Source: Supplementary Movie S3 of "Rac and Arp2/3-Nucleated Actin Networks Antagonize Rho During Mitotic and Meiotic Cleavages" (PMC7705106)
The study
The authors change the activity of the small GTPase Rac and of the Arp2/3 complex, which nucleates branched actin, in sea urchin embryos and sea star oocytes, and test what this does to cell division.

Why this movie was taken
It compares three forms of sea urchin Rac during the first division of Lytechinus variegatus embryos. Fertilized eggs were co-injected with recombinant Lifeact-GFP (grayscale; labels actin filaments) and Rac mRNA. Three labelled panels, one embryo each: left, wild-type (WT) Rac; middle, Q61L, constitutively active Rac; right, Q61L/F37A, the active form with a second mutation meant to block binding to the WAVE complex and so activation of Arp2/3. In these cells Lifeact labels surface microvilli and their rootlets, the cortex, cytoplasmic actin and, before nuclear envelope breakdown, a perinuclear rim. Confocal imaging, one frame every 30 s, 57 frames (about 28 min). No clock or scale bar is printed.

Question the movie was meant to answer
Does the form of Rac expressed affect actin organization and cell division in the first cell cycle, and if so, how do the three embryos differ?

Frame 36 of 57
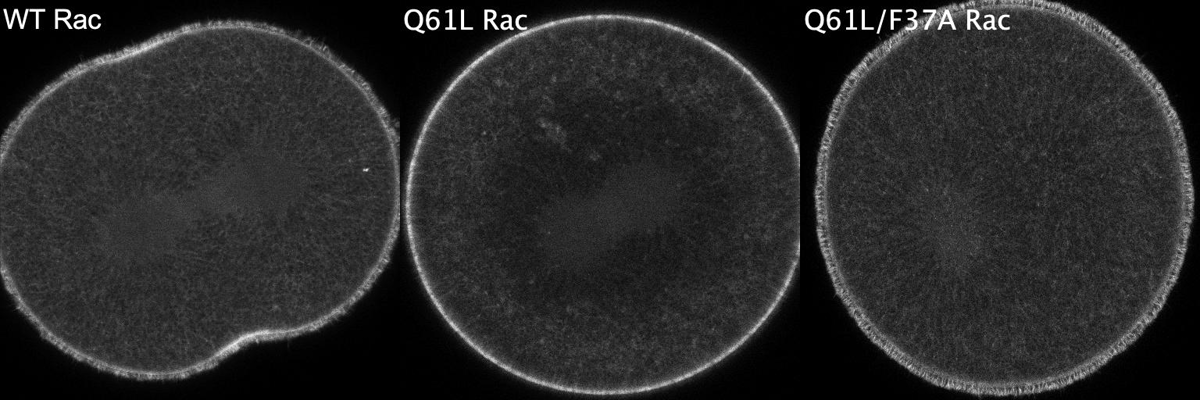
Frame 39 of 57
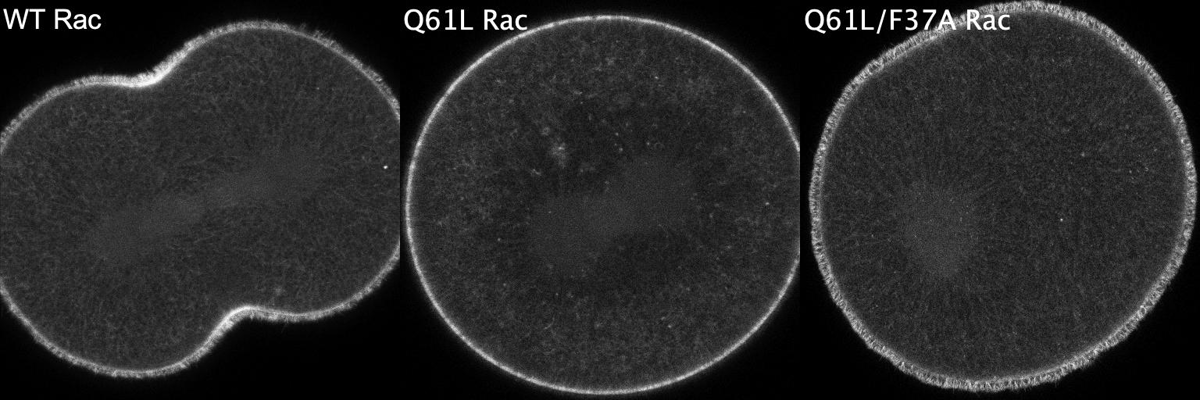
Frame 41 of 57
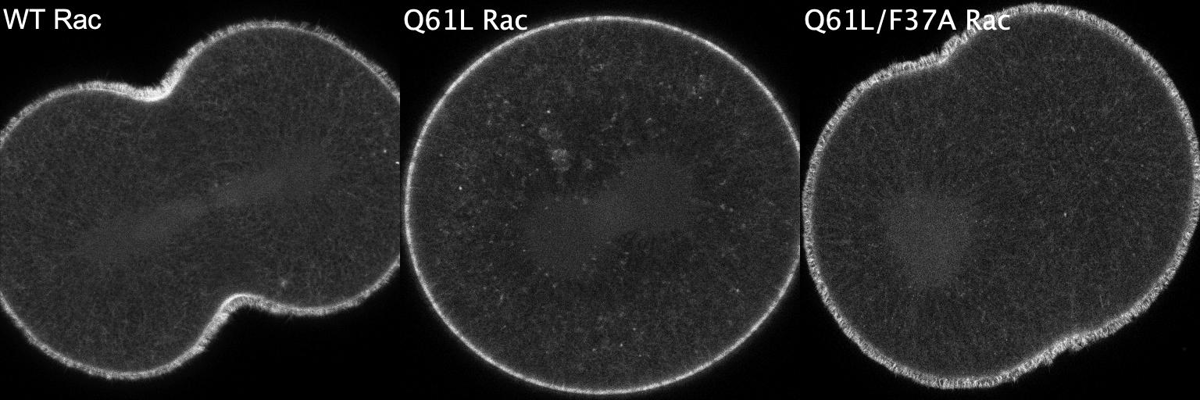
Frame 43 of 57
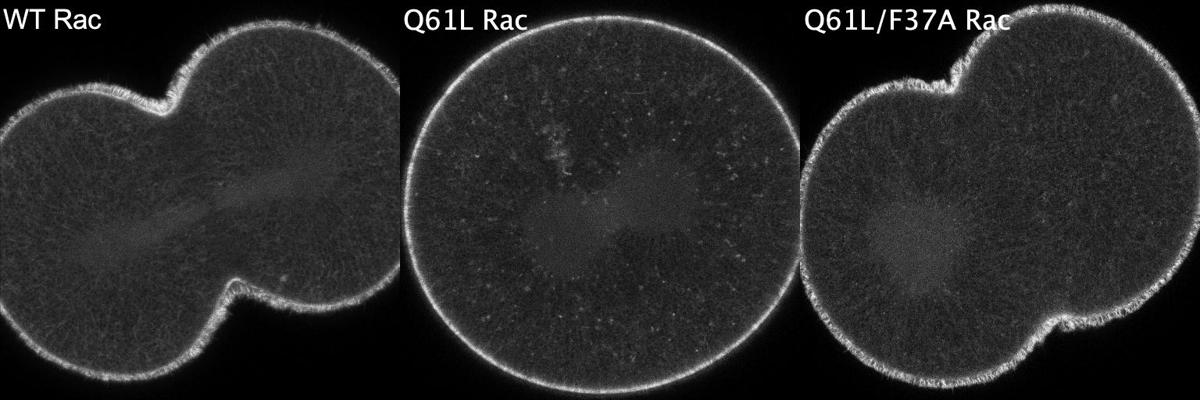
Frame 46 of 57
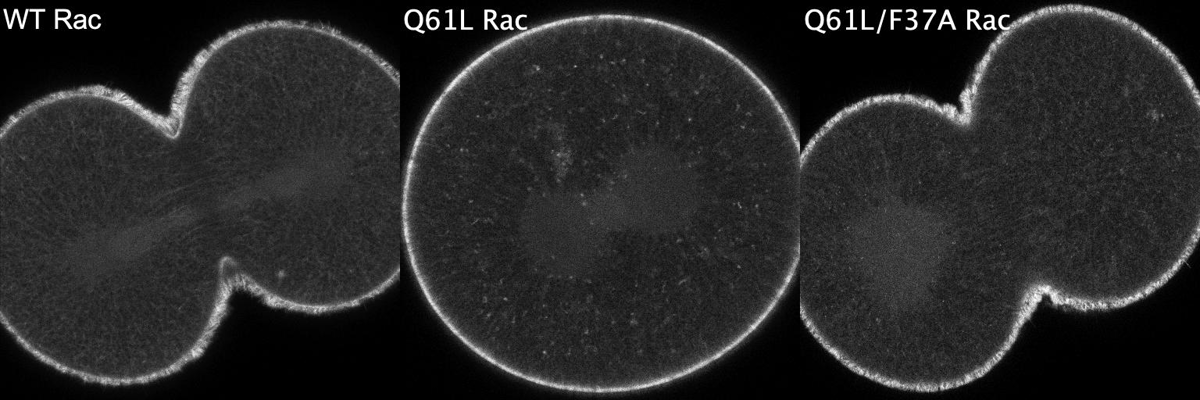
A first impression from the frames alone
A persistent internal actin cluster lies near the presumed division plane of the cell that never furrows. Faint patches occupy this sector from early mitosis. From about frame 33 they condense into a bright, granular streak that lasts to the end. From about frames 39-47 the streak and a trail of puncta point toward the waist between the aster lobes, roughly along the plane where a furrow would be expected, while the overlying cortex stays uniform. The notes mention only scattered puncta and patches. One possibility (inference) is that equatorial signals or converging astral flows gather actin inside the cell although the cortex cannot respond. Another is a damaged region or an injection-site aggregate that the asters happen to push into the plane between them. Its presence before anaphase favours a pre-existing aggregate, but its later shape suggests spindle-related organization.

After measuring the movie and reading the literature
Stray actin clump beside the spindle, furrow failing
In the one filmed sea urchin egg that cannot divide because Rac is locked on, an actin clump forms before the asters separate, moves inward and stops beside one aster, near but not on the plane where the egg should have divided; it looks like a local clump, not an internal attempt at a furrow, and what makes and moves it is untested.

The furrow-plane reading is not supported, and one test of my own first explanation also failed. What remains is one clump in one egg: 1 of 1 first-division active-Rac embryos, against 0 of 4 comparison embryos, two of those judged by eye.

The clump is real. Its contrast reaches 43% above its surroundings at frames 31-34, where the wild-type embryo never exceeds 15%, and it lasts to the end. Up to frame 28 every strong cytoplasmic patch outside the spindle region lies in the same sector. The clump is one of them, but not the brightest early one, which fades in place. It can be followed continuously only from about frame 20-21, still well before the asters visibly separate at about frame 37.

Its position only roughly suggests a division plane. It is always 13-25 pixels to the left-aster side and has no partner on the other flank. Its long axis agrees with the midplane at frames 39-43 and again at 51-55, but with the left aster at 45-47, so orientation does not decide. A random bearing would fall this close to the midplane about one time in six (inference). The cortex above it is hidden by the printed label.

Movement: the cytoplasm on this flank does drift inward at frames 30-37, but the clump moves about two to three times faster than the surrounding tiles, and still creeps inward at frames 39-42 while most of them are still or moving outward. Passive carriage alone is therefore unlikely. Active transport toward the aster, or growth at the inner edge, would fit; both are untested, and a clump entering the focal plane is not excluded.

Is Rac responsible? A later-stage active-Rac cell has central aggregates that merge and then fade, a loose parallel. Against it, the Q61L/F37A embryo also has local early patches, gone by frame 18. Injection sites are not recorded, so an injection mark remains a possible origin.

The paper prints the clump in Fig. 2C h-j without comment and states no gross disruption of first-cycle actin. Its Fig. 5D shows midzone Rho foci surviving active Rac in sea star oocytes, which keeps the equatorial reading possible at about 10%. The nearest work opened, in frog and medaka, finds actin depleted between asters, and in frog a dynein-driven inward burst of organelles at the aster edge. Kept, at about 65%: a local clump that condensed before aster separation and lies near the division plane by inheritance or chance.

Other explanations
1. Equatorial signals gather actin internally: about 10%. For: midplane-like streak axis at frames 39-43; some puncta at the waist; the source's Fig. 5D shows active Rho foci still at the spindle midzone in Q61L oocytes (sea star meiosis), so such a signal can survive active Rac. Against: condensation precedes aster separation; one flank only; offset to the left aster; a random bearing falls within 15 deg of the midplane about 1 time in 6 (inference); puncta are not concentrated at both flanks.
2. Injection-track or damage patch as the ORIGIN of the clump (can be true together with the kept claim): about 40%. For: all early blobs in one sector; the injected Q61L/F37A cell also has local early patches. Against: injection site not recorded; no clear patch at frames 1-3.
3. Q61L-WAVE-Arp2/3 aggregation as origin: about 20%. For: S4 aggregates between asters, merging over frames 1-13. Against: the Q61L/F37A embryo has patches of +21 to 29% (z 5.9-9.3) at frames 6-12, gone by frame 18, so local patches do not need WAVE binding; S4 aggregates fade by about frames 31-34; one cell each.
4. Passive advection alone: about 20%, see above.
5. Artefact (splice, drift, focus): <2% for the clump's existence; no jumps in the main file. Movement into the focal plane from another depth could mimic part of the growth and is not excluded. S4's last frame is out of sequence (nearest frame 19).

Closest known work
Nearest opened: PMC7759381 (passages; Xenopus extract and eggs). Same: cytoplasm is displaced into the midplane by moving asters; organelles make a dynein-dependent inward burst at the growing aster periphery, a possible parallel to the clump moving inward faster than its surroundings. Differs: F-actin disassembles at aster interaction zones; no active Rac; no actin clump.
PMC13640693 (passages opened; 2026 preprint): midplane F-actin depletion in Xenopus extract and medaka; a thin layer of keratin aggregates stays there. Differs in protein, species, no Rac.
PMC7705106 (source, opened): prints the clump without comment.
PMC8714119, PMC11467475 (search abstracts only): sea urchin contractile ring clusters, equatorial and part of the ring, not deep.
PMC6080919 (abstract only): Arp2/3 actin patches around starfish oocyte chromosomes.
Left as new: one unremarked clump in one active-Rac zygote. None of 6 searches found the same; the search covers only open titles and abstracts.

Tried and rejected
My first account, a patch from frames 4-6 carried passively by flow, failed two checks in a check: the brightest early patch fades in place and is not the ancestor, and the clump outruns its neighbours. My first account also stressed the turn of the streak toward the left aster; the axis returns to 111-117 deg at frames 51-55, so orientation does not decide between readings. Unmasked blob search found the cell edge, redone with a mask. Aster segmentation merges with the clump from frame 45. Puncta counts are 3.3-9.6 per 30-deg sector, highest at 120-150 deg where the clump is, not at both flanks. Cortex above the clump is hidden by the label.

